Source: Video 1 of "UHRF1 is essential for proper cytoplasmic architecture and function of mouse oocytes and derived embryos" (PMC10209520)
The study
UHRF1 is known for maintaining DNA methylation in somatic cells, but in mouse oocytes and early embryos most of it is in the cytoplasm. The authors delete Uhrf1 in oocytes (Zp3-Cre) and study the oocytes and the embryos derived from them.

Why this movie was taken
To follow living embryos in culture from the zygote stage. Oocytes were fertilised in vitro with wild-type sperm. Top half: 12 control embryos (Uhrf1 2lox/+). Bottom half: 12 maternal-knockout (mat-KO) embryos, from oocytes lacking Uhrf1. Left: bright field; right: fluorescence of the same embryos. Zygotes were injected with mRNAs for mCherry-histone H2B (red, nuclei and chromosomes) and EGFP-α-tubulin (green, used as a cytoplasmic marker). Spinning-disk confocal stacks were projected; one image every 10 min for 93 h. No clock is printed. Scale bar 20 µm.

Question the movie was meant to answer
Does the absence of maternal UHRF1 change how embryos develop in culture, and if so, when and in what way?

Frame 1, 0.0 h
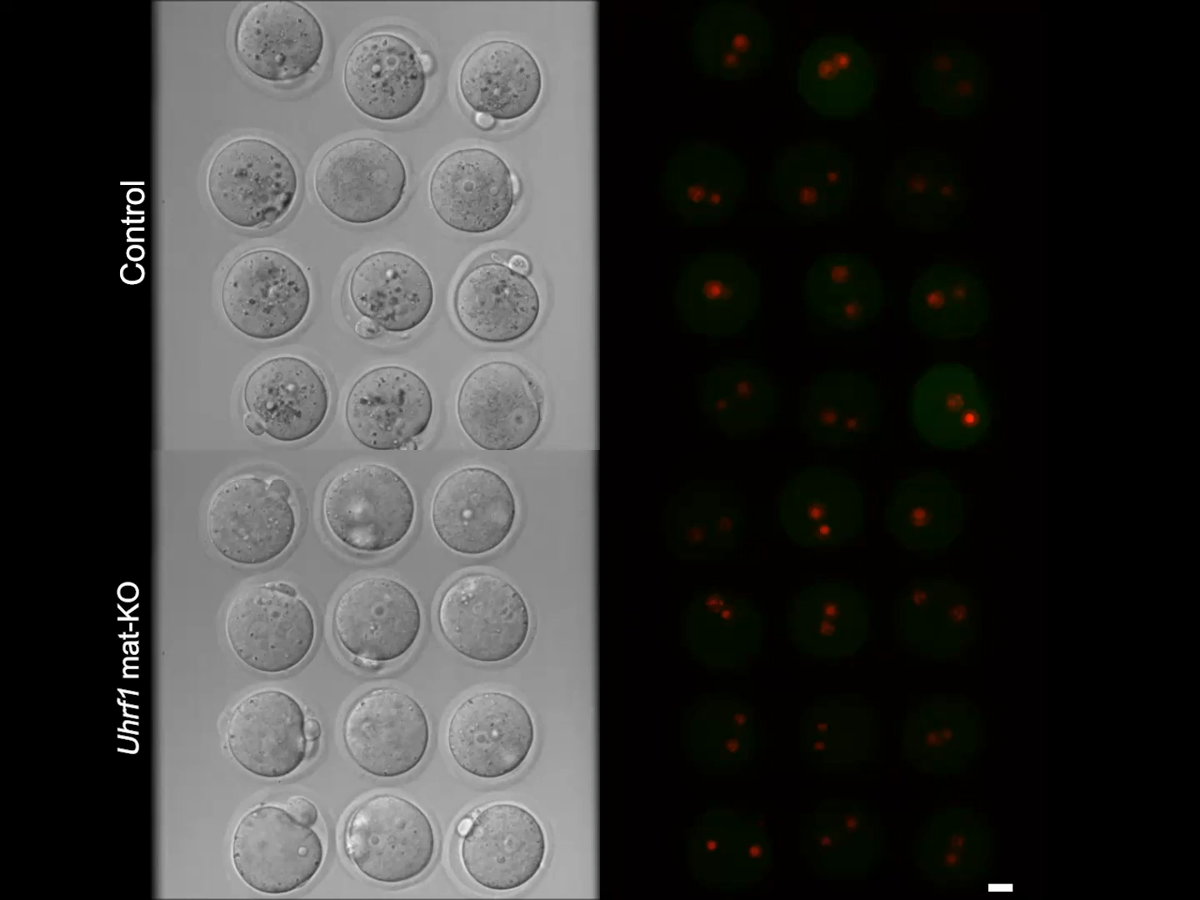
Each embryo is a fertilised egg inside its zona pellucida, running largely on proteins and mRNAs its mother stored during oocyte growth. In mouse, those stores carry it to the two-cell stage, when the major wave of embryonic transcription begins; cleavage, compaction and blastocyst formation normally follow within about four days. Zp3-Cre removes Uhrf1 in the growing oocyte, so mat-KO zygotes lack the maternal supply, while the wild-type sperm brings an intact allele that can act only once transcribed. The film therefore asks whether the missing store matters, and whether any deficit appears early or after the embryo takes over.

All 24 are still at the one-cell stage. H2B marks two separate pronuclei in most, in both genotypes, so maternal and paternal genomes have not yet joined on a spindle; the mat-KO zygote showing one spot probably has overlapping pronuclei in the projection. Polar bodies beside many eggs indicate that meiosis was completed. Fertilisation and pronuclear formation evidently do not require maternal UHRF1. Uneven H2B and tubulin signal probably reflects injected mRNA dose and translation time. Many controls contain coarse, dark cytoplasmic clusters, whereas mat-KO cytoplasm looks smoother with sparse granules. This could reflect altered cytoplasmic organisation, but batch or focus could also explain it.

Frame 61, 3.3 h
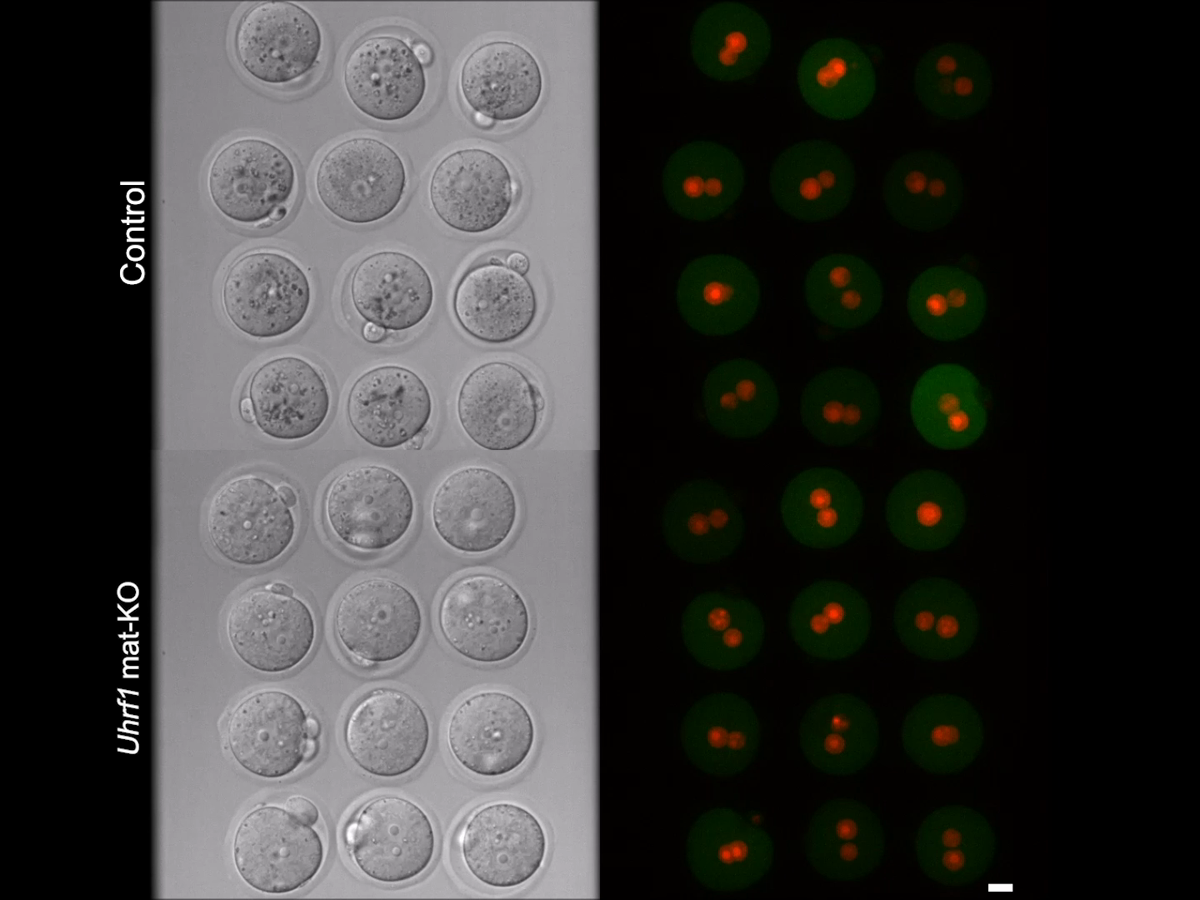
The zygotes are in pronuclear interphase, expanding the two parental genomes and bringing them together ahead of the first mitosis. Pronuclei swell and move inward in both genotypes, most clearly in a mat-KO zygote whose two small, compact pronuclei start far apart and now nearly touch. In mouse zygotes, microtubules and actin drive this migration, while nuclear import and chromatin decondensation enlarge the pronuclei; DNA replication probably falls in this period, though H2B cannot show it. Several mat-KO pronuclei, and at least one control, begin with patchy H2B around dark gaps, probably nucleolus precursor bodies.

The cytoplasm already separates the genotypes. Control clusters hold nearly the same arrangement from one 10-min image to the next (median correlation about 0.9), whereas mat-KO granules largely reshuffle (about 0.5), with almost no overlap between groups although the zona is equally steady in both. Their contents are probably less tethered: UHRF1 is a structural component of the egg's cytoplasmic lattices (PMC13060343, PMC13728194). Lattices are unseen, and stronger cytoskeletal stirring could also cause this.

H2B and tubulin brighten throughout, so maternal UHRF1 is not needed to translate the injected mRNAs. No pronuclei have broken down. The mat-KO zygote with one H2B spot still shows only one, so a true single pronucleus is now plausible.

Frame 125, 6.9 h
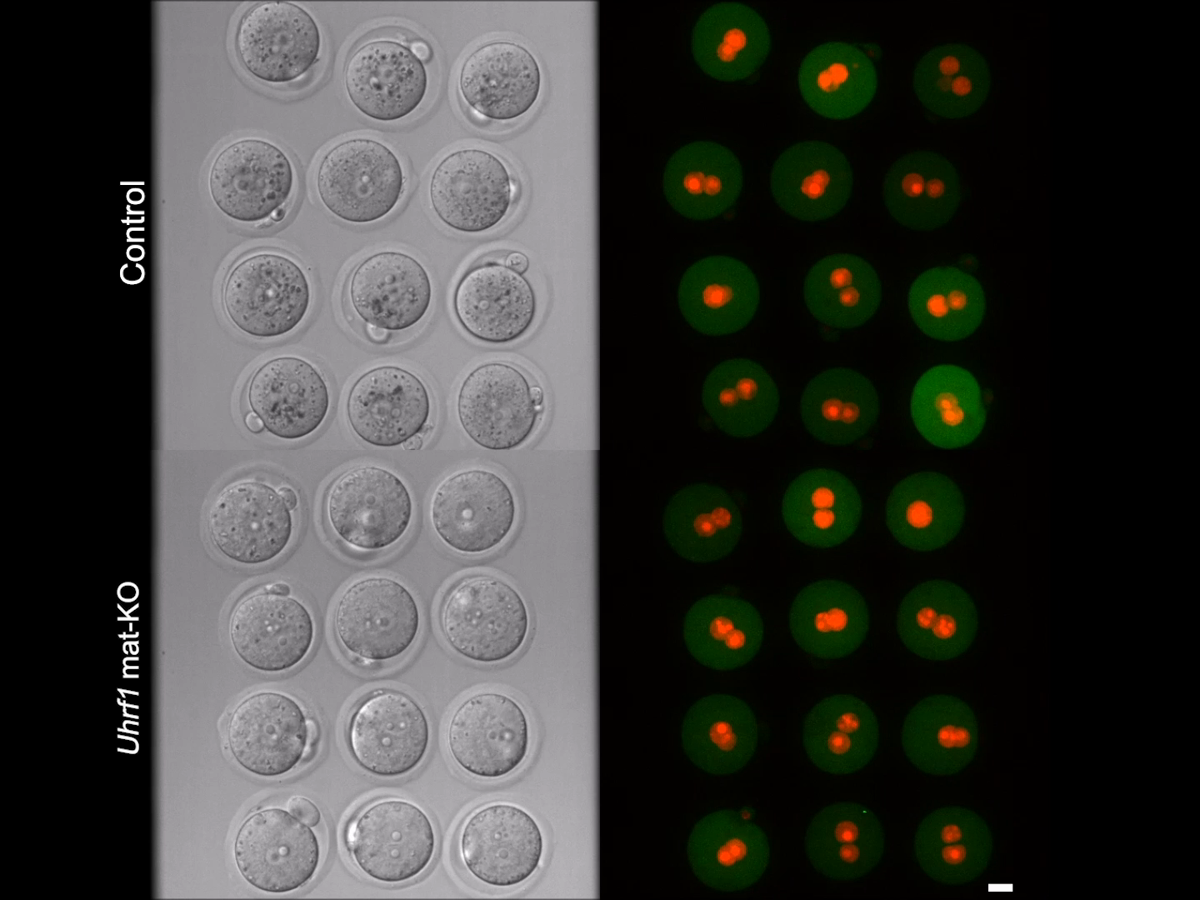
The zygotes remain in first-cycle interphase, with both pronuclei still enlarging and settling against each other near the cell centre. In most eggs of both genotypes the two H2B-marked pronuclei now touch or overlap. None of the 24 has lost its pronuclei or condensed chromosomes, so no embryo has entered mitosis and no cell-cycle difference is visible. The cytoplasmic difference persists: control clusters stay almost fixed between images, while mat-KO granules keep changing places.

H2B continues to accumulate in the pronuclei, probably through ongoing translation and import, and partly through incorporation into chromatin. It is not uniform: early patchiness fades in many pronuclei, but several, especially in mat-KO zygotes, keep bright foci and darker gaps. In mouse zygotes, heterochromatin gathers around nucleolus precursor bodies, which probably explains this texture; uneven expression and projection prevent calling it a UHRF1 effect.

The mat-KO zygote with one spot has grown a single large pronucleus and never resolves a second. Parthenogenetic activation is now a serious possibility, although persistent overlap is not excluded.

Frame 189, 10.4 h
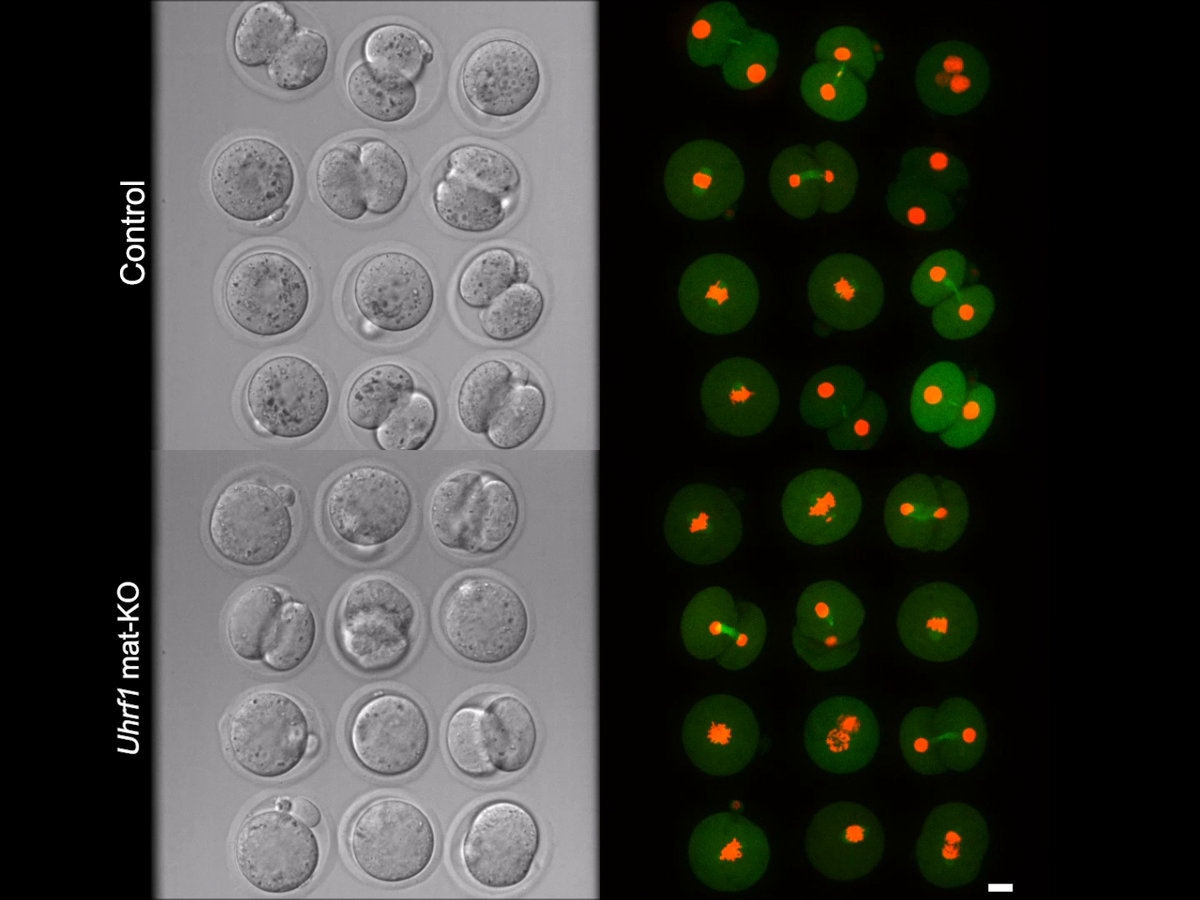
The zygotes have entered first mitosis, breaking down their pronuclei, condensing both parental genomes and gathering them for division. H2B shows the earliest condensation by 7.5 h in a control and by about 7.8 h in a mat-KO. In embryos of both genotypes, two separate chromosome masses lie side by side before forming one plate, in two controls between about 9.2 and 9.8 h and in one mat-KO between 8.5 and 9.2 h. This fits the paired parental spindles known in rodent zygotes (PMC8563290). Tubulin then marks spindles and midzone bridges between daughters.

By 10.4 h, seven controls and four mat-KOs are cleaving or two-cell, with another mat-KO in anaphase. Most others have a plate. One control stays pronuclear, perhaps with a third pronucleus, and one mat-KO is only now condensing chromosomes inside two still-separate pronuclei. Mat-KO zygotes therefore enter and can complete mitosis without maternal UHRF1. They may lag slightly: one has kept a plate for over two hours and another has stray chromosomes, but timing overlaps. The single-pronucleus egg also cleaves, which does not settle its origin.

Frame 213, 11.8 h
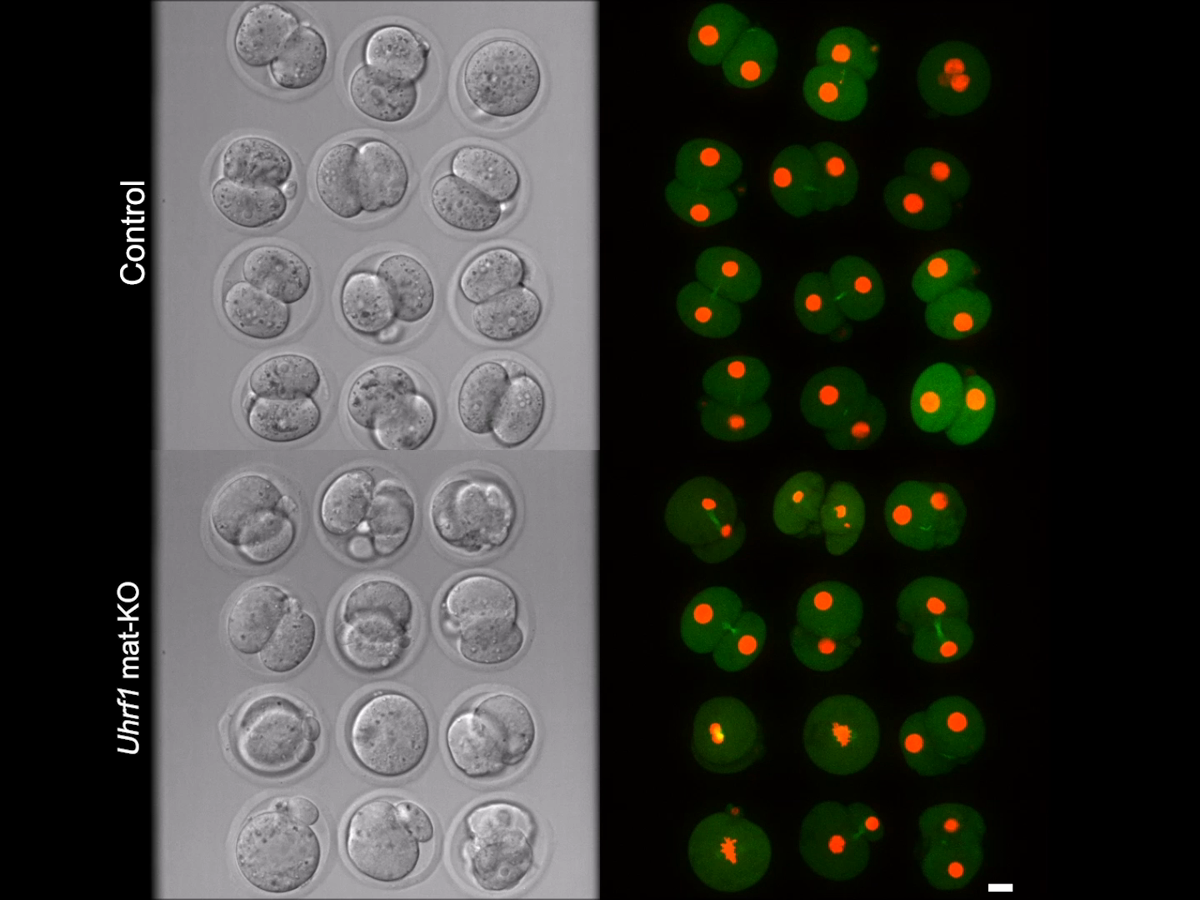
The zygotes are finishing first mitosis: they separate their chromosomes, divide the cytoplasm and rebuild a nucleus in each daughter. The sequence is quick. One control goes from a plate at 10.4 h to separated chromosomes at 10.7 h and a tubulin-rich midzone at 10.9 h, then has round, swelling nuclei by 11.8 h as midzone tubulin fades, probably reflecting chromatin decondensation and nuclear import.

Eleven controls are now two-cell, and the exception stays pronuclear, possibly from abnormal fertilisation. Nine mat-KOs have cleaved or are cleaving. The other three are still in mitosis, one with compact chromatin beside bright tubulin, perhaps anaphase seen end-on. The slight lag persists, but most mat-KOs divide.

Some mat-KO divisions look less orderly. One enters anaphase with a chromosome still off the plate, leaving it outside the main mass in one daughter, a likely segregation error. Another divides very unequally from an off-centre spindle. These are single cases, so a UHRF1 effect remains unproven.

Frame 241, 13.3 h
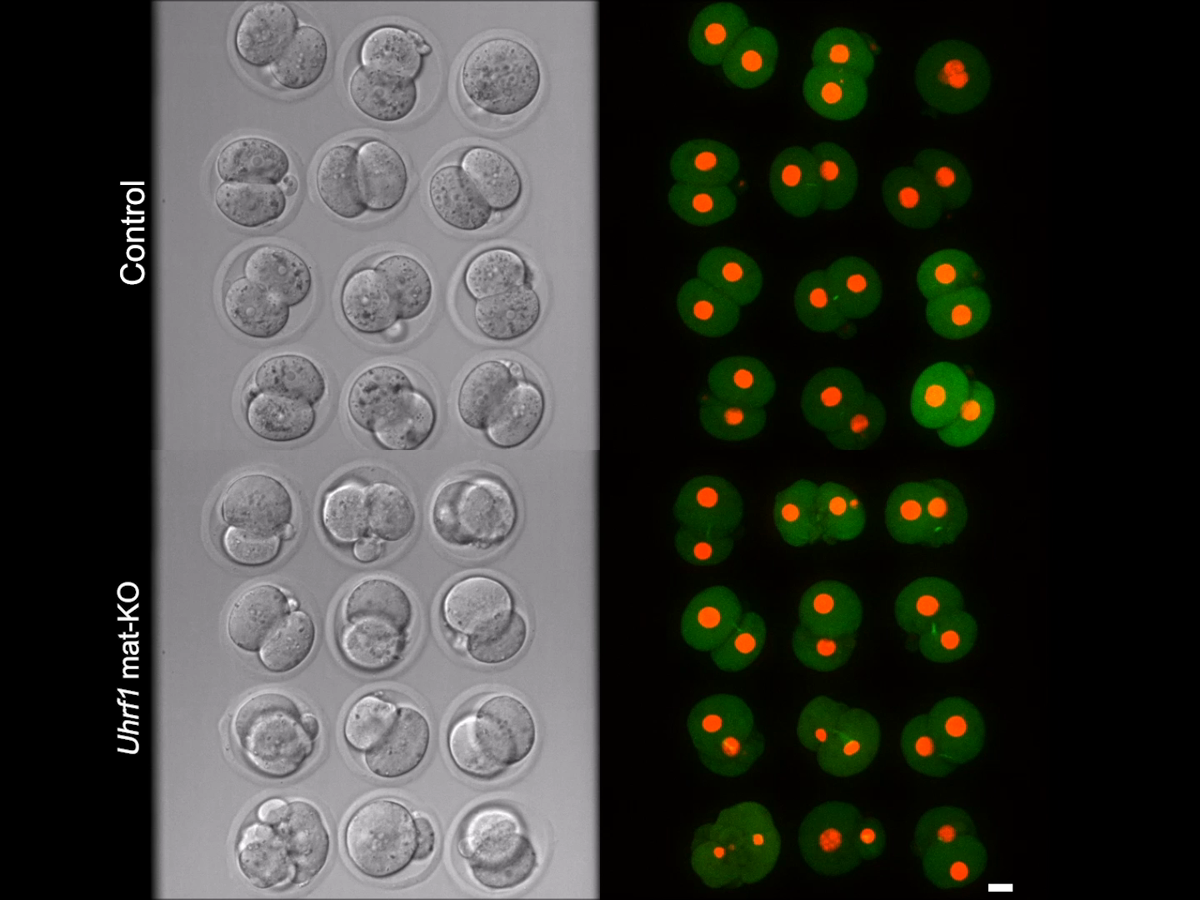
The last mat-KO zygotes complete first mitosis, so all 12 have now divided or are finishing cytokinesis without maternal UHRF1. The compact chromatin beside bright tubulin resolves into two masses by 12.3 h and then two nuclei, supporting my end-on anaphase reading. The two remaining plates separate at about 12.5 and 12.8 h, each with furrowing within about 15 min, but they are late for different reasons. One embryo broke down its pronuclei only at about 10.6 h and then took a normal 1.8 h; the other held condensed chromosomes for about 2.7 h, against 1.5-2.0 h in the 11 dividing controls. Late mitotic entry and slow alignment are thus separate faults.

Quality differs among divisions. The excluded chromatin has rounded into a micronucleus, confirming missegregation in that embryo. The latest divider becomes multilobed by 13.3 h, from cortical blebbing or fragmentation. Clearly unequal daughters appear in several mat-KOs, in the extreme case with the smaller cell about 15% of the projected area, but in no two-cell control. This suggests disturbed spindle positioning or cortex, although tilt exaggerates some.

Eleven controls stay two-cell in interphase, with round nuclei and mostly faded midzones; the twelfth remains pronuclear, perhaps arrested.

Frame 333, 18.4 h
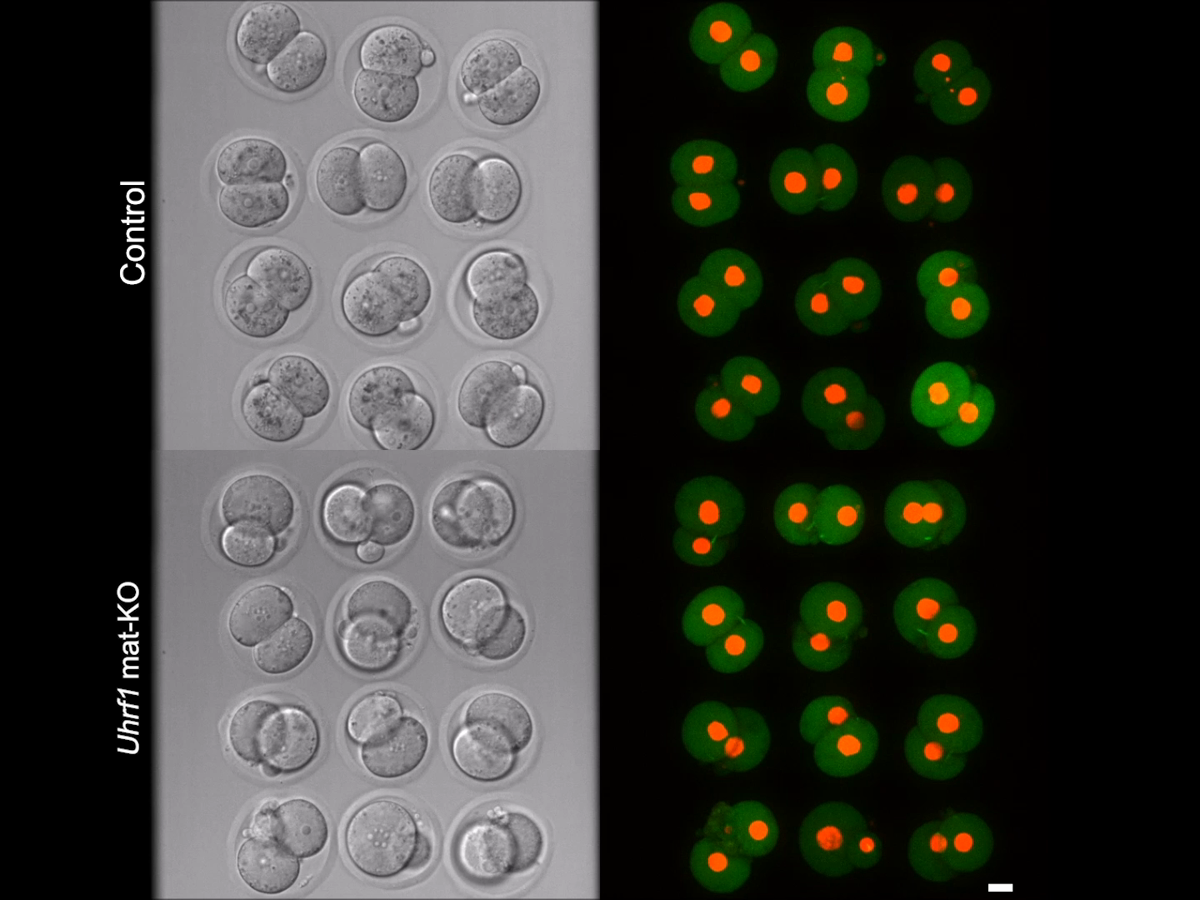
The two-cell embryos are in a long second interphase. In mouse, this stage brings the major wave of genome activation and DNA replication, but H2B and tubulin report neither. No blastomere has entered second mitosis in either genotype. Many control nuclei become angular, while most mat-KO nuclei stay rounder; cytoskeletal forces or nuclear-envelope mechanics could contribute, but this is tentative. Tubulin bridges remain in several mat-KOs, perhaps as persistent interphase bridges or because those embryos divided later.

The delayed control was slow rather than arrested, correcting my suggestion: its chromosomes are condensed and scattered by 15.0 h, separate with laggards at 16.7 h, and leave H2B fragments between daughters. Extra pronuclei would explain this, so errors are not confined to mat-KOs.

The multilobed mat-KO rounds into two nucleated blastomeres beside a granular fragment mass, so fragmentation was partial. The earlier micronucleus dims but remains as a small, faint H2B body beside its nucleus, perhaps because little chromatin or poor import limits its H2B. Unequal mat-KO daughters remain unequal.

